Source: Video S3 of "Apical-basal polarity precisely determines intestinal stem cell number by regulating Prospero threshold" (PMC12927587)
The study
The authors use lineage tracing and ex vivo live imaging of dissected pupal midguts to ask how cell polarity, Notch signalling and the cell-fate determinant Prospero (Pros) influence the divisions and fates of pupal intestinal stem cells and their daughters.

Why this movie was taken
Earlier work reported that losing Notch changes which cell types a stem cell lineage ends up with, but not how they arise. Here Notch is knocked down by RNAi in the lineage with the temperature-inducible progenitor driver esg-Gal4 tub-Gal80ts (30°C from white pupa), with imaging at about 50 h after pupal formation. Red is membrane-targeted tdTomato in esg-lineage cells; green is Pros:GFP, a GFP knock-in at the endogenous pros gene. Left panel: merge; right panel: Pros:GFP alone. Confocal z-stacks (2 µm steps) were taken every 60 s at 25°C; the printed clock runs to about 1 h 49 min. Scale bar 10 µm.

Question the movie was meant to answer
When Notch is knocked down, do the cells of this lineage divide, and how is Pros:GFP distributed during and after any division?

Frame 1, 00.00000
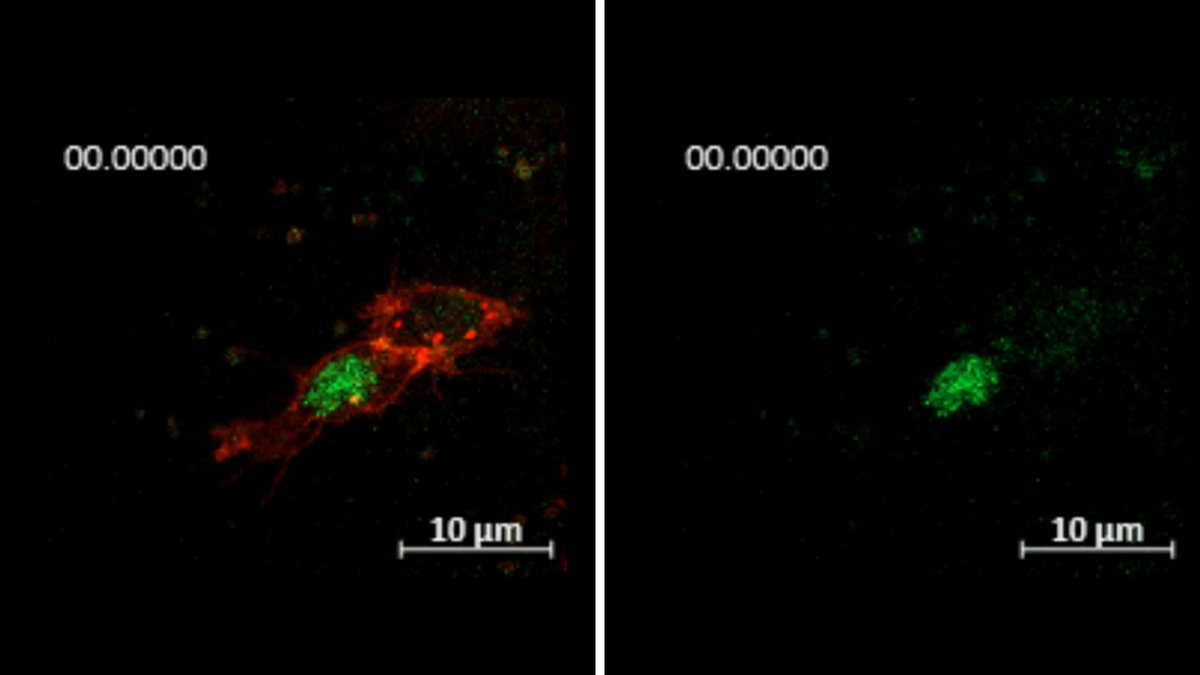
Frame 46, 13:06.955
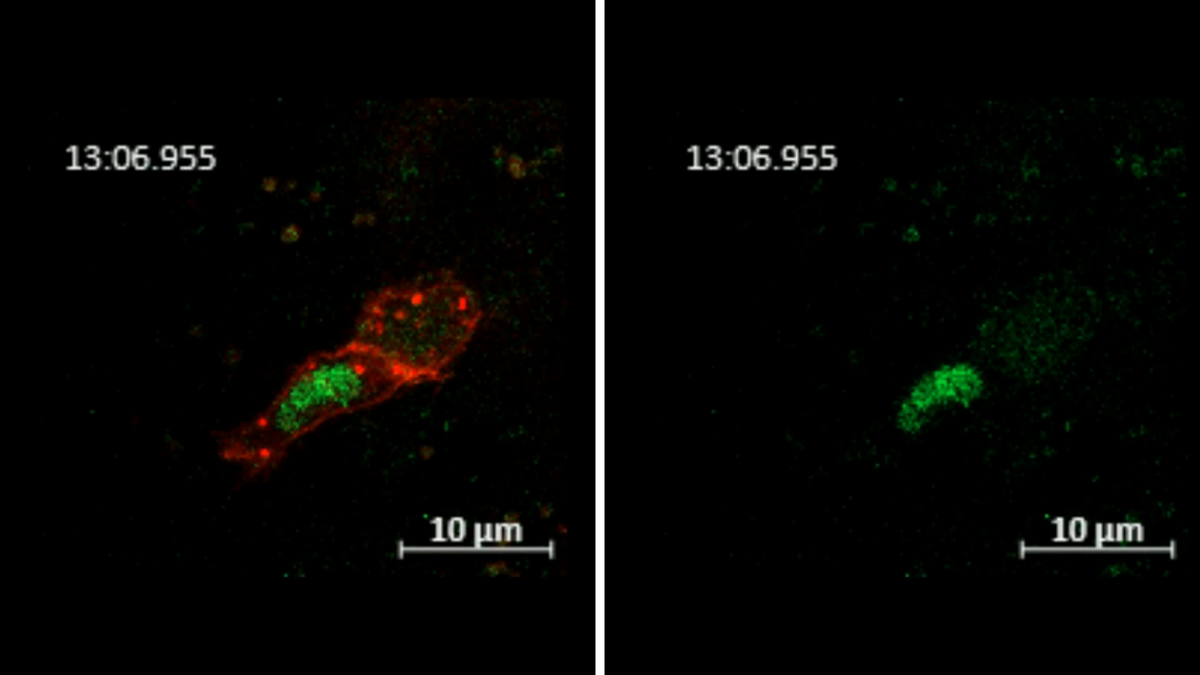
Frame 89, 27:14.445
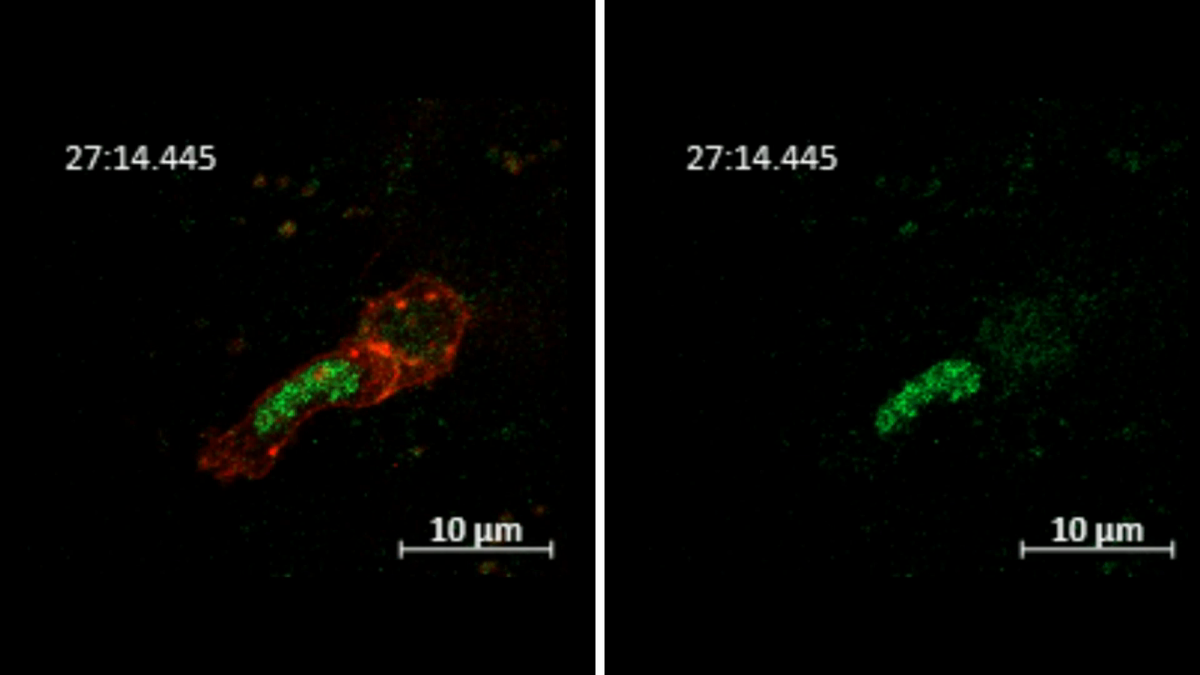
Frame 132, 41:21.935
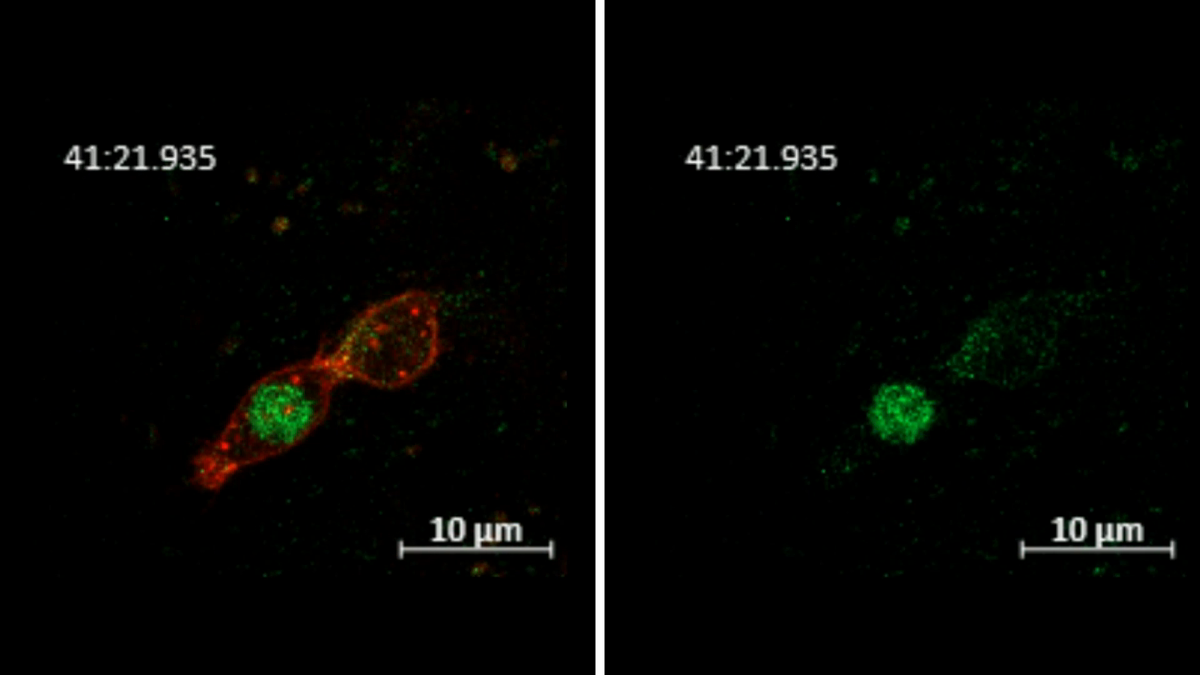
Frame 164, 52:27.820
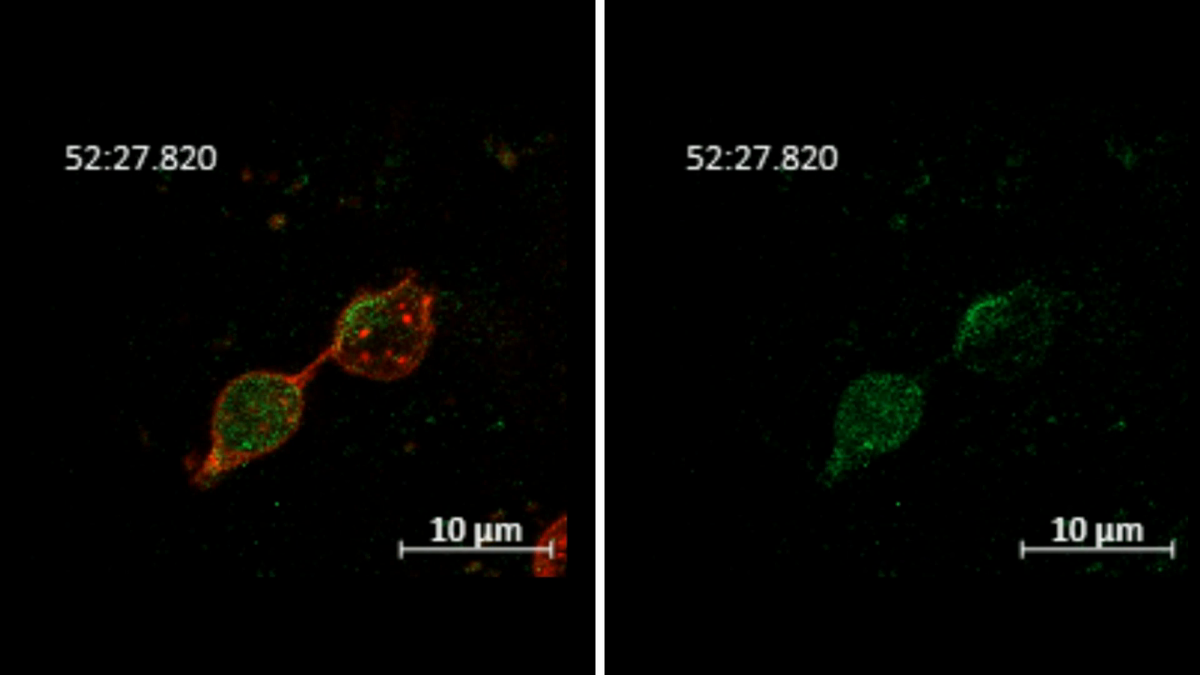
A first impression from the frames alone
Notch knockdown may add Pros-positive cells through repeated asymmetric division of a Pros-low cell rather than by making both daughters Pros-high. Seen: the starting pair is already unequal for Pros. The Pros-high cell gives two Pros-positive daughters, while the Pros-low cell divides again and makes one Pros-inheriting and one Pros-poor daughter. The result is three cells with compact, probably nuclear Pros and one without. Inference: if the starting pair were sisters from an earlier asymmetric division, the Pros-low cell is repeating that division within the same window in which its sister makes its pair. Extra enteroendocrine cells could then come from extra rounds of the normal programme. The background says the route to altered cell types was unknown.

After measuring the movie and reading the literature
Second unequal division adds hormone cells without Notch
In the one filmed fly gut lineage with Notch knocked down, the dim sister cell divided unequally and made one more hormone-cell-like daughter plus a dim one; the source paper already reports this, and adds that the dim cell later becomes a hormone cell too.

The tests that would make this movie decisive are missing: no second Notch-RNAi lineage, no filmed division of an ISCP with Notch intact, no Notch reporter and no later fate. What follows is 1 of 1 lineage; the general claim rests on the source paper's fixed tissue.

In the pupal gut a stem cell normally divides unequally into an apical progenitor (ISCP) and a Pros-rich enteroendocrine mother cell (EMC). Each then divides once, equally, giving two stem cells and two enteroendocrine (ee) cells. The first reader proposed that without Notch the Pros-low cell divides asymmetrically again.

The observation holds. The pair is unequal from the start: EMC nucleus 70-108, dim cell 16-23, background near 1. The EMC shares Pros equally (final 88.0 and 88.6). The dim cell carries a cortical Pros crescent, with averaged asymmetry 0.32-0.43 against 0.09-0.22 for its membrane; single time points overlap slightly with the controls. It divides at about 1:37-1:40 and the crescent goes to one daughter. At the end that daughter reads 63 and its sister 8, without overlap under disc jitter. 'One without Pros' should read 'one with weak Pros'.

The single control pair has a dimmer sister: median ratio 0.00-0.08, against 0.13-0.26 here. In 3 of 3 pair movies without Notch knockdown the Pros-low sister does not divide before the end, so they cannot show how it would.

The interpretation is right in its core and needs two corrections. A normal ISCP also divides once, so Notch loss changes the mode of division rather than the number (inference). And 3+1 is transient: 71% of 79 null four-cell clones at 60 h, but four ee cells in 91 of 91 at 90 h. The fourth cell arises by delayed Pros accumulation. The make-up of the other 29% at 60 h is not given in what I read. That failed pros repression and Mira drive the second crescent is the paper's inference, supported by staining and pros-lacZ and untested by this movie.

All of this is the source paper's stated conclusion: Results, Fig 1J-R, Fig S1C-E and S1D's plot over time, Discussion and Fig 7N. Much of what the first reader asked for is done there, by clones and staining.

One detail I did not find stated is the crescent's drift away from the EMC over about 55 min. It is one cell, with rotation not excluded. Low interest as a discovery; a sound reading of the movie.

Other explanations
Normal programme, not a Notch effect: about 4%. Against: control four-cell clones are 2+2 (n=32, 47) and the one control ISCP measured has little Pros. For: no movie opened films a control ISCP dividing.
The dim cell is a separate pISC making its first asymmetric division: about 4% for this lineage. For: a pISC shows the same crescent, and kinship before frame 1 is unseen. Against: the two cells touch at the start and stay joined by a long membrane tether.
Crescent is membrane thickness, bleed-through or focus: about 2%. Against: averaged red asymmetry is lower, direction is stable between neighbouring windows, and unequal inheritance persists after cytokinesis. For: single-time-point ranges touch.
The 3+1 outcome is final: about 1%; the paper's 90 h clones are four ee in 91 of 91.
Residual Notch makes the dim daughter: not excluded in this RNAi cell; null clones also give 3+1, which argues against it being required.

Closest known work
PMC12927587 (opened; source) is the nearest: same movie, same conclusion, plus null clones, Mira, pros-lacZ and the later fate of the dim cell. Nothing in the finding is left as new. PMC10701448 (opened; companion STAR Protocol): same imaging method; the passages read describe pISC asymmetric division, not Notch RNAi. PMC9281564 (opened; review): cites Guo and Ohlstein 2015 for pISC asymmetric division giving ee cells. Guo and Ohlstein 2015 (PMC5431284) and Takashima 2011 (PMC3873147): tried, not in the open collection; the source paper credits earlier work with the four-ee outcome of Notch defects.

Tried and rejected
Checked held frames, panel offset, background, red bleed-through and disc placement; none explains the unequal ISCP division. Disc placement does matter for the starting ratio, so medians are used. Looked for a Notch-intact ISCP division: 0 in 4 movies. Crescent drift not promoted (one cell). Five literature searches found no earlier open report of this second division; the two older papers that matter most could not be opened.

